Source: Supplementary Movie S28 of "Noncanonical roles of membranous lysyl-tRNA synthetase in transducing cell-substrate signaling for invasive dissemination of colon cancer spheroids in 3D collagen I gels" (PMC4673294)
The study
The authors embed spheroids of human colon cancer cells in 3D collagen I gels (2 mg/ml), change the level or signalling of lysyl-tRNA synthetase (KRS), and film how the cells behave.

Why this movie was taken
It probably belongs to the set S25 to S30, HCT116 spheroids in which KRS-expressing cells and cells with KRS stably knocked down by shRNA (clones 2-1, 2-3 or 5-4) are compared, with stable expression of ERK, paxillin or both. Which clone and which construct is shown is not known; the caption is not available. Grey transmitted-light-type images, one panel, no fluorescent marker visible. Imaging began about 3 h after embedding. The printed clock runs from 00:00 to 001:02:39, read as days:hours:minutes, so about 26.7 h. The frame interval is unsure: captions of similar movies say every minute for 30 min, which does not fit this clock. Scale bar 40 µm.

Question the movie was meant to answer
How do the spheroid's outline and the cells at its edge behave over about a day in the gel, and do any cells leave the spheroid?

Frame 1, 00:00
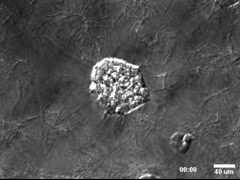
The spheroid is a ball of HCT116 colon cancer cells held together by cell-cell junctions, which in this epithelial line rely largely on E-cadherin, and embedded in a mesh of collagen I fibres. Whether its edge stays sealed depends on a balance: junctions and cortical actomyosin pull cells inward, while integrin adhesions let edge cells grip and pull on collagen. In other work, KRS at the plasma membrane associates with the laminin receptor p67LR and integrins and promotes signalling through ERK and paxillin, loosening cell-cell contacts and favouring invasion. The experiment asks whether changing this pathway alters dissemination, but the clone and construct here are unknown, so no behaviour can be assigned to KRS yet.

About 3 h after embedding, the cells form one compact mass roughly 110 µm across, and none has clearly detached. The margin is smooth along one side but angular elsewhere, with straight stretches between corners and a collagen strand meeting one corner, so edge cells are probably already attached to the matrix and pulling on it; a shape kept from spheroid formation is an alternative. A bulging cell and short projections at the margin could be early protrusions or simply loosely packed cells. The small group of rounded cells nearby is already separate, so it is not evidence of escape.

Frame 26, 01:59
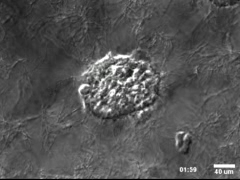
The spheroid is spreading outward as a joined mass while the collagen around it is drawn inward. Over two hours it widens fairly steadily from about 115 to 150 µm, with a smaller gain along its other axis. HCT116 cells divide roughly once a day, so growth alone cannot explain this. More likely, cells flatten and edge cells advance through actin protrusion and integrin grip on collagen; swelling or loosening of the packing could contribute. The compact, granular interior now shows broader, more elongated contours, which fits cells changing shape.

A pointed projection extends from one corner by 00:29, then the angular side fills out into a curve. Meanwhile fibres move toward the spheroid by about 2.5 µm at 100 to 125 µm from its centre and only about 0.6 µm beyond 185 µm, and a strand facing the angular side shifts about 3 µm inward. Swelling alone would push fibres outward, so the cells are probably gripping and pulling. In glioblastoma spheroids, collagen is also drawn in before cells migrate out, partly through spheroid surface tension (PMC11069407), so tension of the whole mass may add to edge traction. The bulging cell rounds up by 00:59 but stays attached, perhaps before mitosis or because its junctions are loosening. No cell has clearly left.

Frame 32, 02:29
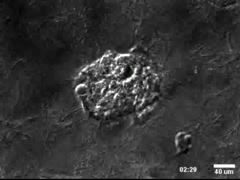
The spheroid keeps spreading as a joined sheet-like mass, now mainly on the side with the rounded cell, where the margin advances several micrometres while the opposite edge barely moves. Growth this one-sided over 30 minutes argues against uniform swelling and fits local actin-driven protrusion with integrin grip on collagen. On that side the nearby fibres move about 1.7 µm toward the spheroid, against roughly 0.6 µm on average around it, so the advancing cells are probably pulling on the gel as they protrude.

The rounded cell is carried outward and now has an almost complete circular outline, yet neighbouring cells extend alongside it and keep it within the margin. Mitotic rounding remains possible, but no division is visible; weakened junctions or a dying cell would look similar.

Inside, a dark pit widens beneath a curved rim. Its shading is opposite to that of the rounded cell, so it is probably a fluid-filled gap or vacuole, or a surface dip as cells rearrange. The smooth lower margin has become less distinct, though focus may contribute. No cell has left.

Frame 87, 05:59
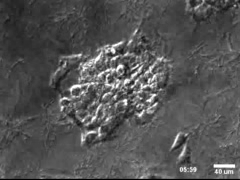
The spheroid is opening from a joined mass into separate advancing fronts, with edge cells pulling ahead of those behind them. On the side with the rounded cell, a leading strip gains roughly 45 µm, first as a ragged margin and by 05:59 across a smooth space. It still seems tethered at its lower end, so complete escape is not shown. Either junctions behind it have parted, or the space holds a very thin, low-contrast lamella. A second group pushes out as a joined lobe at the lower corner, and a pointed process extends above, probably along a collagen fibre.

The nearby rounded cells separate and elongate into two spindles, so the gel supports single-cell polarisation. Another cell mass spreads into view.

The rounded cell stays round through 04:59 without dividing, making normal mitosis unlikely. The dark pit shrinks within an hour, favouring a transient gap or surface dip. Interior cell outlines become clearer, consistent with thinning or looser packing.

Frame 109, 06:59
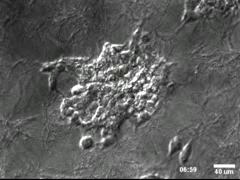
The lower lobe is loosening its outermost cell without letting it go. At 05:59 a taut, straight edge links that lobe to the corner beside it. By 06:29 this edge has drawn back into scallops and a gap opens, and by 06:59 the outermost cell is a smooth sphere about 25 µm wide. A low-contrast textured sheet and a narrow bridge still run from it to the lobe, so its thick contacts have thinned but it has not escaped. It has barely moved, so contractile tension was probably released as junctions yielded, rather than the cell crawling away. Rounding could mean lost matrix grip, approaching mitosis or early death.

The leading strip sends a pointed process about 20 µm further into the collagen. Its lower tether thins to a thread while its upper end is clearly joined to the spheroid, so it is a branch anchored mainly above.

The two single spindles shorten into ovals, showing that their polarity is transient. The neighbouring mass extends a long process toward the spheroid, probably along aligned fibres. The long-lived round cell begins to flatten into a low oval at 06:59.

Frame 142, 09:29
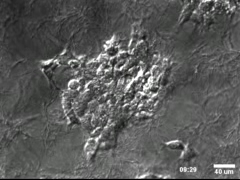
The round cell below the lower lobe regains grip and re-forms broad contact with its neighbours. It becomes irregular by 07:29, and by 07:59 it is elongated, in contact with the lobe and sending a pointed process away from the spheroid. The regained polarity argues against early death. Brief mitotic rounding is possible, but two daughters are not clearly resolved. The lobe is now a joined, multicellular strand reaching about 20 µm further.

Elsewhere, protrusion gives way to consolidation. The leading strip's tip hardly advances, while its taut edge becomes lumpy, a rounded body appears at its base and a side process forms, probably as cells follow it and probe the collagen. The upper process similarly thickens. Clearer interior outlines suggest continued flattening or loosening.

The long-lived round cell at the margin is a flattened oval through 07:59 and is round again by 08:29, still attached; partial spreading that failed would explain this, although a neighbour taking its place cannot be excluded. The two separate cells reshape with little net travel, and the neighbouring mass withdraws its long process. No escape is confirmed.

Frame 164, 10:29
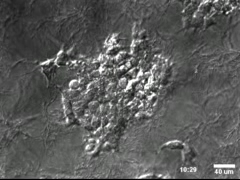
The leading strip is letting go of its lower anchor while staying joined to the spheroid above, supporting the earlier reading that it is a branch anchored there. At 09:59 it still arches tautly around the smooth space with its thread reaching the margin. By 10:29 the thread ends short as a tapered stub and a thick cell body bulges from the strip's middle, so a cell is probably shortening as its rear adhesion releases, or sliding forward along the strip. The rounded body at the base gives way to a row of small beads. Blebbing, a thinning bridge or a fragmenting dying cell could each produce this, and it leaves the upper connection looking weaker.

The lower lobe withdraws its pointed process by roughly 10 µm and its end cells round up, so its advance was reversible. Smooth oval contours emerge inside, perhaps nuclei in flattening cells or rounded cells, though focus may contribute. The long-lived round cell remains undivided, one separate cell lengthens into a crescent, and none clearly escapes.

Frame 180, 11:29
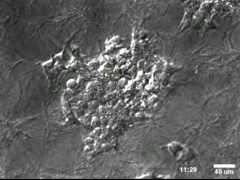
The leading strip is reinforcing its link to the spheroid rather than breaking away. The beads at its base give way by 10:59 to a compact cluster of cell bodies, and by 11:29 the base is broad and angular. This weakens the dying-cell and thinning-bridge readings and suggests that cells moved or re-spread into the bridge, with blebbing a possible intermediate state. The lower release also looks partial or reversed: a taut edge again runs from the strip's tip down toward the collagen strands, and a narrow process points away above, probably following a fibre. The tip itself barely advances, so the cells are re-anchoring and widening the branch.

A small pointed projection appears at the opposite corner, and the neighbouring mass again extends a tapered process toward the spheroid. The lower lobe's large rounded end cells become smaller, irregular contours without clear advance. The separate crescent-shaped cell shortens beside its neighbour. The long-lived round cell stays attached and undivided, and no cell escapes.

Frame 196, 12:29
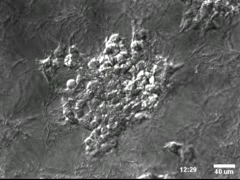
The cells of the leading strip are becoming individually distinct while remaining bridged. The broad base resolves into separate bodies by 11:59. By 12:29 a compact, lumpy cell about 15 by 25 µm stands out between the spiky tip group and the spheroid. Low-contrast material still joins it to the tip, a continuous lower rim runs beneath it, and granular material covers roughly 30 µm back to the spheroid. Cells are probably rounding up as junctions and matrix grip loosen; the lumpy surface could also mean blebbing or early death. The thin bridges mean that detachment is not shown.

Cells along the upper margin likewise become rounder and more distinct, suggesting looser packing there. On the side below the long-lived round cell, the smooth curved boundary breaks into irregular contours, and a domed interior cell loses its outline, probably as cells re-spread or shift depth.

The opposite corner extends its pointed process slightly, while the lower lobe stays joined without advancing. The long-lived round cell remains attached and undivided.

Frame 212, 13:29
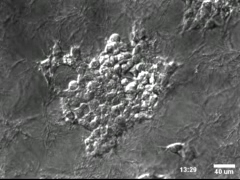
The leading strip is keeping and clarifying its link to the spheroid. By 13:29 its cells form an almost continuous arch over the smooth space, with a rounded, granular contour at the base where only faint material lay. Cells probably re-spread or moved into the bridge, or a thin lamella thickened. The lumpy cell now looks like a cluster of small beads, so blebbing or early death of that one cell remains possible.

Cells deeper on the lower side show polygonal outlines with shared, three-way borders, which suggests they are flattened and tightly joined even while the upper margin is loose. There, the outermost cell rounds into a smooth sphere about 20 µm wide, perhaps before mitosis or from lost grip, while a neighbouring round cell gives way to an elongated one by 12:59.

The opposite corner's process shortens slightly and the lower lobe does not advance. One separate cell re-extends a thin process. The long-lived round cell stays attached; no escape is confirmed.

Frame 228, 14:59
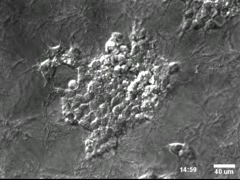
Cells on the upper margin are loosening from those behind while staying attached. The smooth outermost sphere is gone by 13:59, replaced by a small cap over a larger bright body. By 14:29 this group forms a knob above a shallow cleft. Division could give two bodies, but paired daughters are not resolved; re-spreading or cells sliding past one another fits as well.

At the opposite corner, the pointed process gives way to a rounded body about 20 µm wide, probably because its cell moved forward into the process or lost matrix grip and rounded up.

The smooth space beneath the leading strip gains a sharper, nearly continuous border, suggesting that surrounding cells hold a tensed edge, perhaps through cortical actomyosin. The long-lived round cell sits in that border's corner. It is about 18 to 19 µm wide, almost unchanged over this interval but narrower than the roughly 24 µm of 04:29. If it is the same cell, this slow narrowing favours shrinkage or gradual extrusion over mitosis, though a focus shift could contribute.

The strip's tip extends a thin process along or beside a fibre, and the lower lobe tapers slightly. No escape is confirmed.

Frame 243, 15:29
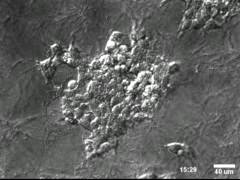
The cells around the smooth space are giving up part of its taut border, so the tensed edge was short-lived. Its lower side, nearly continuous at 14:59, now has a gap and granular material near the leading strip's lower end, while the side beside the spheroid and the arch above persist. A thin cell edge or tether probably retracted or lost adhesion, although movement out of focus could look similar.

The long-lived round cell remains at the corner of this space, still about 18 to 19 µm wide, so losing part of the border did not change its shape or size. It has neither divided nor left.

The strip's tip cells reshape without net advance: one forms a rounded knob and a thin process reaches upward, perhaps probing collagen. The upper-margin knob becomes angular and straighter-sided, which fits re-spreading under tension rather than detachment.

One separate cell extends a pointed process about 10 µm further, again showing reversible polarity. The lower lobe and the opposite corner's rounded body hold position; no escape is confirmed.

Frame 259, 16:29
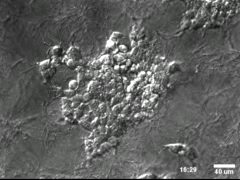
The leading strip's cells are drawing in and rounding up while staying in place. At 15:59 they are still spiky, but by 16:29 the base cell has lost its upward process and become a granular, rounded body about 25 µm wide with a small smooth sphere beside it, and the strip's lower point is blunt. Reduced collagen grip with cortical actomyosin contraction would explain this; the sphere could be a bleb, a separate cell or a division product. The bodies still touch in an arch, with granular material leading to the spheroid, so this is individualisation without confirmed escape.

Packing also loosens inside: a large domed contour breaks into smaller bodies by 15:59, and by 16:29 a narrow dark seam opens below the upper-margin cells, whose outlines sharpen. Parting junctions are likely, although a focus shift could exaggerate it.

The neighbouring mass again extends a thin process toward the spheroid, while the lower lobe and long-lived round cell hold position.

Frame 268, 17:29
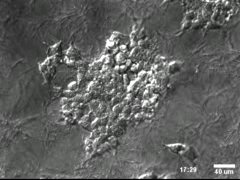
The leading strip's cells are gripping the collagen again, so the rounding at 16:29 was a reversible contraction and my reading of individualisation was premature. The base cell first becomes lumpier and loses its small smooth sphere by 16:59, then regains a pointed upper process. By 17:29 the tip cells have gone from separate knobs to one angular, joined group with sharp corners and a lower point reaching toward the fibres. Renewed actin protrusion and integrin adhesion under tension would explain this. The sphere's quick loss favours a bleb or a re-spreading cell over a lasting division product, yet the strip gains almost no ground.

The long-lived round cell flattens from a sphere into a dome, perhaps starting to spread or being squeezed by neighbours, though a focus shift could contribute. An elongated body sharpens beside the interior seam, which fits continued loose packing there. The lower lobe's end tapers slightly along a fibre, and no cell escapes.

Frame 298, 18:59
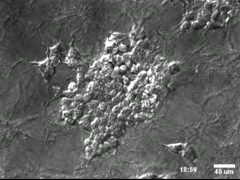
The leading strip's tip cells turn their renewed grip into outward protrusion: a thin process appears by 18:29 and by 18:59 points nearly 20 µm away from the spheroid, while the tip group narrows into a star shape. Actin-driven extension along or toward collagen, with contraction of the cell bodies behind it, would explain this. The base cell also slims, but the arch still links the strip to the spheroid, so this is probing without escape.

Inside, loosely packed cells below the upper margin rearrange. The large domed body gives way to smaller ones by 18:29, a long smooth edge forms beside them, and the elongated cell next to the seam shortens and becomes lumpy. Cells probably slide or re-spread as contacts change; division is unproven, and a focus shift may contribute.

The long-lived round cell becomes spherical again, so its flattening was not the start of stable spreading. The lower lobe's tapered end draws back slightly, and no cell leaves.

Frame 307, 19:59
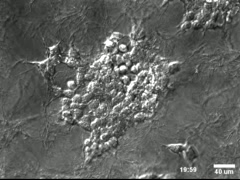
The leading strip keeps probing the collagen while staying tied to the spheroid, but its outward process is close to its limit. It gains only about 2 to 4 µm in an hour, after nearly 20 µm before, and the upper corner sharpens to a point while the cell bodies behind barely move. Actin-driven extension is therefore probably held back by weak traction, by collagen ahead or by the junctional arch. The base cell becomes lumpier, perhaps contracting or blebbing, but still bridges the arch.

Loosening is clearer inside. Below the upper margin, one cell becomes a crisp sphere edging a smooth, cell-free-looking pocket, and the lumpy cell beside the seam rounds up. Cells toward the lower side and in the lower lobe also resolve into more distinct bodies. Weaker cell-cell contact would explain this, although a focus shift could sharpen many outlines at once.

The long-lived round cell looks smaller and less evenly spherical, which could reflect shrinkage or a change in depth, and it stays at the margin. The opposite corner's rounded cell extends a short point, showing that it has regained some polarity. No escape is confirmed.

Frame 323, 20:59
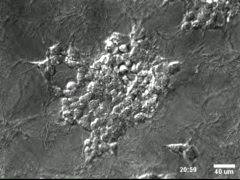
Cells in the lower lobe and interior are moving from rounded to spread shapes, partly reversing the loosening described at 19:59. In the lobe, a smooth, rounded cell at the side facing the two separate cells holds its shape through 20:29, then by 20:59 is angular with a point about 10 µm long directed into the gel. Renewed integrin grip under actomyosin tension probably explains this, since the lobe itself does not advance. Inside, the rounded cell beside the seam becomes angular by 20:29, and a rounded cell toward the lower side gives way to a longer contour, consistent with re-spreading against neighbours, although cells may also shift depth.

The long-lived round cell widens from roughly 14 to 20 µm, which argues against the steady shrinkage I suggested. Swelling, partial spreading or a change in depth could explain it; it has not divided.

The leading strip's upper points shorten and its outward process stops gaining ground, so its probing has stalled. The arch persists and no cell escapes.

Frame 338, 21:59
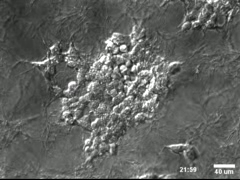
Cells inside the spheroid are closing up again. Beside the seam below the upper margin, the smooth pocket around an angular cell is partly filled by 21:29, and by 21:59 small, closely packed bodies occupy it. Neighbours have probably moved or spread into a transient gap and remade contacts, although cells shifting depth would look similar. This weakens my 19:59 reading of progressive interior loosening.

The long-lived round cell loses its sphere, first becoming lopsided by 21:29 and then a hooked, crescent-like body continuous with the cell below it. Partial spreading or squeezing by neighbours fits; two daughters are not resolved, and its earlier flattening reversed.

The lower lobe's new point is blunt by 21:29, so that cell's grip on the gel did not become an advance. In the leading strip, the base cell forms a clearer bridge to the tip group, whose outward process gains nothing. A cell at the neighbouring mass's edge rounds up. No escape is confirmed.

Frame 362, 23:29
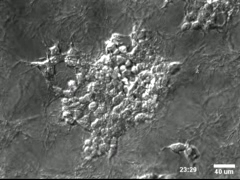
The lower lobe turns from failed probing to real polarisation, but in a different direction. By 22:59 the cell facing the two separate cells has lengthened, and by 23:29 it is a spindle with its tip roughly 12 µm further into the gel. Actin protrusion with renewed collagen grip would explain this, so the blunting at 21:59 was a pause. The spindle stays alongside its neighbours, while the lobe's older tapered end shortens and its cells round up.

The long-lived round cell first spreads into a low dome at 22:29, then by 23:29 gives way to a small sphere above a second body. Re-rounding or separation from the cell beneath fits; late division is possible but unresolved.

Inside, the small bodies beside the seam merge into a long, branched edge, probably through re-spreading or shifting depth. A smooth sphere about 15 µm wide appears toward the lower side, perhaps entering mitosis. The leading strip's bodies round slightly without advance, one separate cell becomes plumper, and none escapes.

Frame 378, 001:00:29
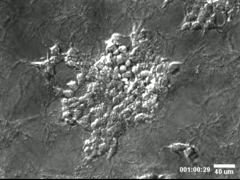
A cell toward the lower side of the spheroid rounds up briefly and then re-spreads, which would fit a division but does not prove one. The smooth sphere seen there at 23:29, about 16 µm wide, has a narrow band across it, possibly a metaphase plate. It becomes a tilted oval by 23:59, and by 001:00:29 broader, irregular contours replace it. Anaphase elongation followed by re-spreading daughters would suit this timing, but two daughters are not resolved and a neighbouring cell already lay beside it, so flattening without division or a depth shift remains just as possible.

The long-lived round cell and the body beneath it join into a hooked shape by 23:59, then part into two angular, flattened bodies. Both are probably gripping neighbours or matrix again, so the re-rounding at 23:29 was brief.

Below the upper margin, one cell swells into a crisper sphere while the long branched edge beside the seam breaks into shorter pieces, suggesting that contacts there keep turning over. The lower lobe's spindle stays polarised without advancing, and the leading strip holds its reach. No cell escapes.

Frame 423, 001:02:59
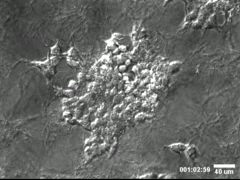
The cells of the leading strip tighten their grip on collagen while the strip stays where it is. Its beaded base cell becomes a smoother, pointed body by 001:01:59, with fine straight strands running back toward the spheroid and a narrow bridge to the tip group, whose upper corner also sharpens. Integrin adhesion opposed by actomyosin tension would explain these taut shapes; the strip's reach is unchanged, so traction and retention seem balanced.

The long-lived round cell turns blocky by 001:01:29, then rounds up again, so its flattening at 001:00:29 was not stable adhesion. The domed edge cell on the lower side contracts into a compact oval. The lower lobe's spindle shortens by roughly 5 µm while its older end tapers again, showing that polarity still switches between cells. The suspected division yields no resolvable daughters and remains unproven.

In the neighbouring mass, rounded edge cells flatten and extend points. After nearly 27 h, the spheroid remains a branched, connected mass with no confirmed escape.

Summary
The HCT116 spheroid behaves as a contest between cell-cell junctions holding neighbours together and edge cells gripping and pushing into collagen, probably through integrins and actin. At 00:00 it is a compact ball about 110 µm across. By 01:59 it widens as a joined mass, too fast for growth alone, while fibres around it are drawn inward by up to about 2.5 µm. By 05:59 it opens into separate fronts: a leading strip, a lower lobe and an upper process. Its outlined area has grown almost threefold by then, and by 09:29 the branched mass spans roughly 250 µm.

Expansion then slows sharply: area rises by roughly 15% to 14:29 and hardly afterwards. Edge cells repeatedly extend, round up and re-spread with little net gain. The strip's cells become distinct but stay bridged at 12:29, form a clear arch by 13:29, contract at 16:29 and grip again by 17:29. Its outward process lengthens mainly between 17:59 and 18:59, then stalls. Interior packing loosens around 14:59 to 19:59 and partly closes by 21:59. One division is suspected between 23:29 and 001:00:29, but two daughters are not resolved. Images are 30 minutes apart and the one at 19:29 is blank, so brief events can be missed.

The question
The movie answers the question partly. The outline clearly changes from compact (00:00) to branched and irregular (05:59, 09:29), then largely holds its reach (14:59, 19:59, 001:02:59). Edge cells protrude and loosen, but mostly stay connected or reconnect.

No cell is confirmed to leave. The best candidates stayed linked: the lobe's round cell kept a thin sheet and bridge at 06:59 and was broadly in contact by 07:59, and the strip's distinct cell at 12:29 kept low-contrast bridges. Out-of-focus contacts or gaps cannot be excluded in a single unlabelled plane. The two separate cells were already outside at the start. In a movie that is probably the paper's parental HCT116 spheroid, cells are clearly separate by 001:08:00, later than this movie ends, so escape is visible with this kind of imaging but might come later here. Because the clone and construct are unknown, nothing can be attributed to KRS, ERK or paxillin.

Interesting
1. Spreading and gel pulling are both front-loaded, but pulling ends first. Fibres move inward mainly before about 03:00, spreading continues to about 05:59, and fibres then drift back outward by about 1 µm. Net pull on the gel is therefore not rising when the outline plateaus. I am confident of the plateau and the inward shift, but not of the cause; in glioblastoma spheroids surface tension contributes to early collagen contraction (PMC11069407). Myosin inhibition with fibre tracking, laser cutting of the strip's bridge, or inhibiting MMPs would separate traction, junctional retention and matrix resistance.

2. The two separate cells repeatedly polarise yet do not migrate far. The upper ends about 15 µm from its start and the lower perhaps 30 µm, most of it in the first six hours. Junctions to the spheroid therefore cannot be the only limit on migration; weak traction or matrix confinement could contribute. Confidence is moderate, with only two cells that overlap at the start. Tracking many single cells with MMP or myosin inhibition would test it.

3. The long-lived round cell stays at the margin for about a day without a resolved division. It flattens at 06:59 to 07:59, re-rounds, and narrows from about 24 µm at 04:29 to 15 µm at 19:59 before changing shape again. It could be arrested, poorly adherent, or slowly extruding, and its identity through the shape changes is uncertain. Confidence in any one explanation is low. A nuclear label, FUCCI reporter, caspase dye and z-stacks would distinguish them.

